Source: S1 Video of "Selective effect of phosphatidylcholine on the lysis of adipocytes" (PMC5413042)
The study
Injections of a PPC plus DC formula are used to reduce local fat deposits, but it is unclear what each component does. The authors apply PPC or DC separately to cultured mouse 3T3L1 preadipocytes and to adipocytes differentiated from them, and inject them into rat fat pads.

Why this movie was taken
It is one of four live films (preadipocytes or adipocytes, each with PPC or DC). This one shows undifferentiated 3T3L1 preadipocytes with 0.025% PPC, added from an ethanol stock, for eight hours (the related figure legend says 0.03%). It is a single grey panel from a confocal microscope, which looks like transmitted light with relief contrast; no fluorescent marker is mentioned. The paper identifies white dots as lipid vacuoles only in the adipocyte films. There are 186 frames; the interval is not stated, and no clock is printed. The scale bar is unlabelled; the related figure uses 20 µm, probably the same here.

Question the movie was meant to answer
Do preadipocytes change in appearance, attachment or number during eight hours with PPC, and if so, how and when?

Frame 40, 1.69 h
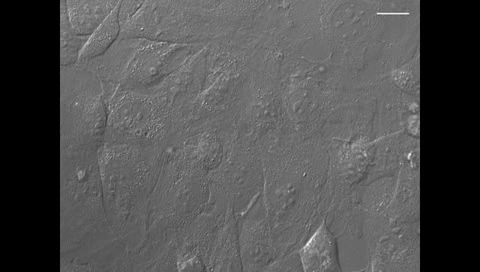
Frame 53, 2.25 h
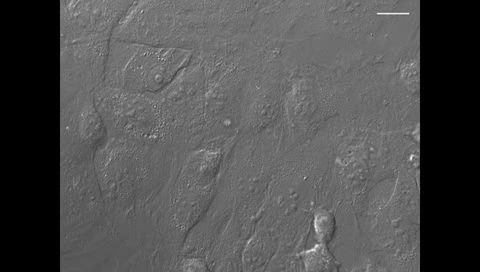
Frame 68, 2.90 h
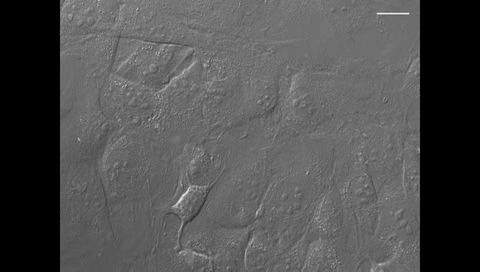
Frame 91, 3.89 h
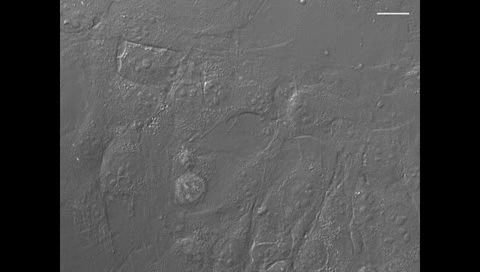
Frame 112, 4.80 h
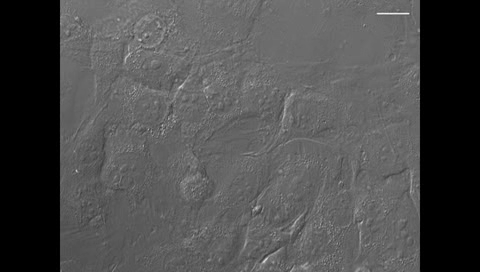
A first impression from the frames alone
Rounded cell swells for minutes, then loses its relief in one frame step without blebbing or leaving the substrate. Seen: the cell retracts from about 2.6 h, is a steep-sided sphere by 3.2 h, swells (earlier notes: about 15 to 17.5 µm if the bar is 20 µm), and between 3.68 and 3.72 h turns into a flat-looking granular disc of similar width that stays in place. Bright inclusions become visible inside it at 3.63-3.89 h. Known: swelling before rupture is typical of lytic, not apoptotic, death. Inference: membrane rupture in a single cell. It is notable because PPC without the detergent is expected not to dissolve membranes, and surrounding cells with the same exposure survive. One cell without a control cannot assign the cause to PPC.

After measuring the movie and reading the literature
One rounded cell apparently bursts in a single frame
One fat-precursor cell pulls in, rounds up, swells slightly and loses its raised outline within one frame, probably because its membrane burst, but nothing tested membrane rupture, and the paper's own figure labels this same film as the other treatment, the detergent.

This is one cell in one movie, and membrane rupture was not tested: there is no dye, z-stack or vehicle film.

What is seen: a preadipocyte near the centre of the field retracts, becomes a sphere tethered by retraction fibres, and leaves beads where the fibres break. Its diameter is steady at about 19.3 µm (frames 74-81), then rises to roughly 21-22 µm over four frames (bar assumed to be 20 µm). Relief falls slowly over those frames, then by 44% between frames 86 and 87. Fine contrast elsewhere is unchanged; coarse contrast falls by about 2%, slightly beyond its usual range, far too little to explain the step. A granular disc remains, later shows a nucleus-like core, and shrinks near the end. The first reader's description holds, with corrected sizes and a gradual start.

What is inferred: the best reading is lysis of a dying cell, about 75%. In relief optics, losing cytosol flattens the image while granules remain. The drop itself is not specific: a dividing cell in the same film loses relief as strongly when its daughters spread. Here there is no plate, furrow or spreading lamella. A height change of this cell alone remains possible.

No complete repeat was found in the three other films. In S2 one small body, already rounded at the start, loses 47% of its relief in one frame.

The source paper undermines the reason for interest. Fig 2C prints this disc, flipped, as 'DC, 8 hour', and prints S2 in the 'PPC' column; the video legends say the reverse. Both preadipocyte films conflict, while both adipocyte films agree. The '8 hour' panels match frames near 97 in both films by eye, implying either a 5-minute interval with movies of about 15 hours, or mistimed panels. I lean slightly to S1 being the detergent film: S2 has many divisions and the blot shows caspase cleavage with 0.03% DC. Similar viability for both reagents in Fig 2A weakens that.

Swelling followed by abrupt rupture is a documented form of lytic death, and deoxycholate lysis of 3T3-L1 cells is published. Nothing here bears on how PPC acts. The useful outcome is a warning: S1 and S2 should not serve as PPC-versus-DC evidence, or with the assumed 2.6-minute clock, until the labels and interval are clarified.

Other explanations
1. Failed mitosis or a living cell re-spreading after rounding: ~13%. For: sphere on retraction fibres; re-spreading daughters also lose relief fast (S1 53-55, S2 117-121). Against: no plate or furrow, no spreading lamella at the step, disc keeps its width and granularity.
2. Height or focus change of this cell only, or overgrowth or engulfment by a neighbour: ~10%. For: single optical section; cell edges later appear beside the disc. Against: inclusions remain visible through the step. Not testable without a z-stack.
3. Global refocus, drift, splice or compression: ~2%. For: -2% coarse-band change beyond baseline. Against: fine contrast and registration unchanged.
4. Apoptosis with secondary necrosis: a subtype of the favoured reading, not separable. No blebs or fragments seen, but brief ones could be missed.
5. PPC-specific lysis: not testable; labels conflict, no vehicle film, and a similar step occurs in the sister film.

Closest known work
Nearest: PMC6994697 (passages read), quantitative phase time-lapse of lytic death: swelling, cells staying adherent, then rupture with a steep loss of cell mass. Same kind of event; other cell lines and drugs, many cells, propidium iodide and caspase signals; it describes blebs, not seen here.
PMC3261832 (passages read): in 3T3-L1 cells deoxycholate causes membrane lysis and necrosis, PPC alone apoptosis. Same cells and reagents; bulk assays, no single-cell film.
PMC8988282 (review, passages read): deoxycholate acts as a detergent causing necrosis; PPC, apoptosis.
PMC12384366 and PMC10657445 (search abstracts only): abrupt rupture in ethanol necrosis of HeLa cells; swelling-activated NINJ1 in regulated necrosis.
Left as new: only a single, unlabelled example of such a step in a 3T3L1 preadipocyte, with the reagent in doubt.

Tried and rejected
Large focus jump, drift or duplicated frame at 86-87: rejected, apart from a -2% coarse-band change. Fixed-position circle fit: unreliable because the cell moves; replaced by a boundary tracer usable for frames 73-85. Relief-drop scan of S1 and S2: hits include this cell (86-88), the S2 body (106-108) and mitotic re-spreading (S1 53-55, S2 119-121), so a drop alone does not prove rupture; other hits that I viewed were debris, re-spreading or movement, and not every S2 hit was viewed. Frame-to-frame pattern match inside the cell dips at the step (0.82) but also dips later (0.79 at frame 93), so it does not mark the step uniquely. S2 as a DC control: rejected, label conflict. S2 tracking before frame ~100 was off target and not used; after ~frame 92 the S1 window drifts onto the neighbour.

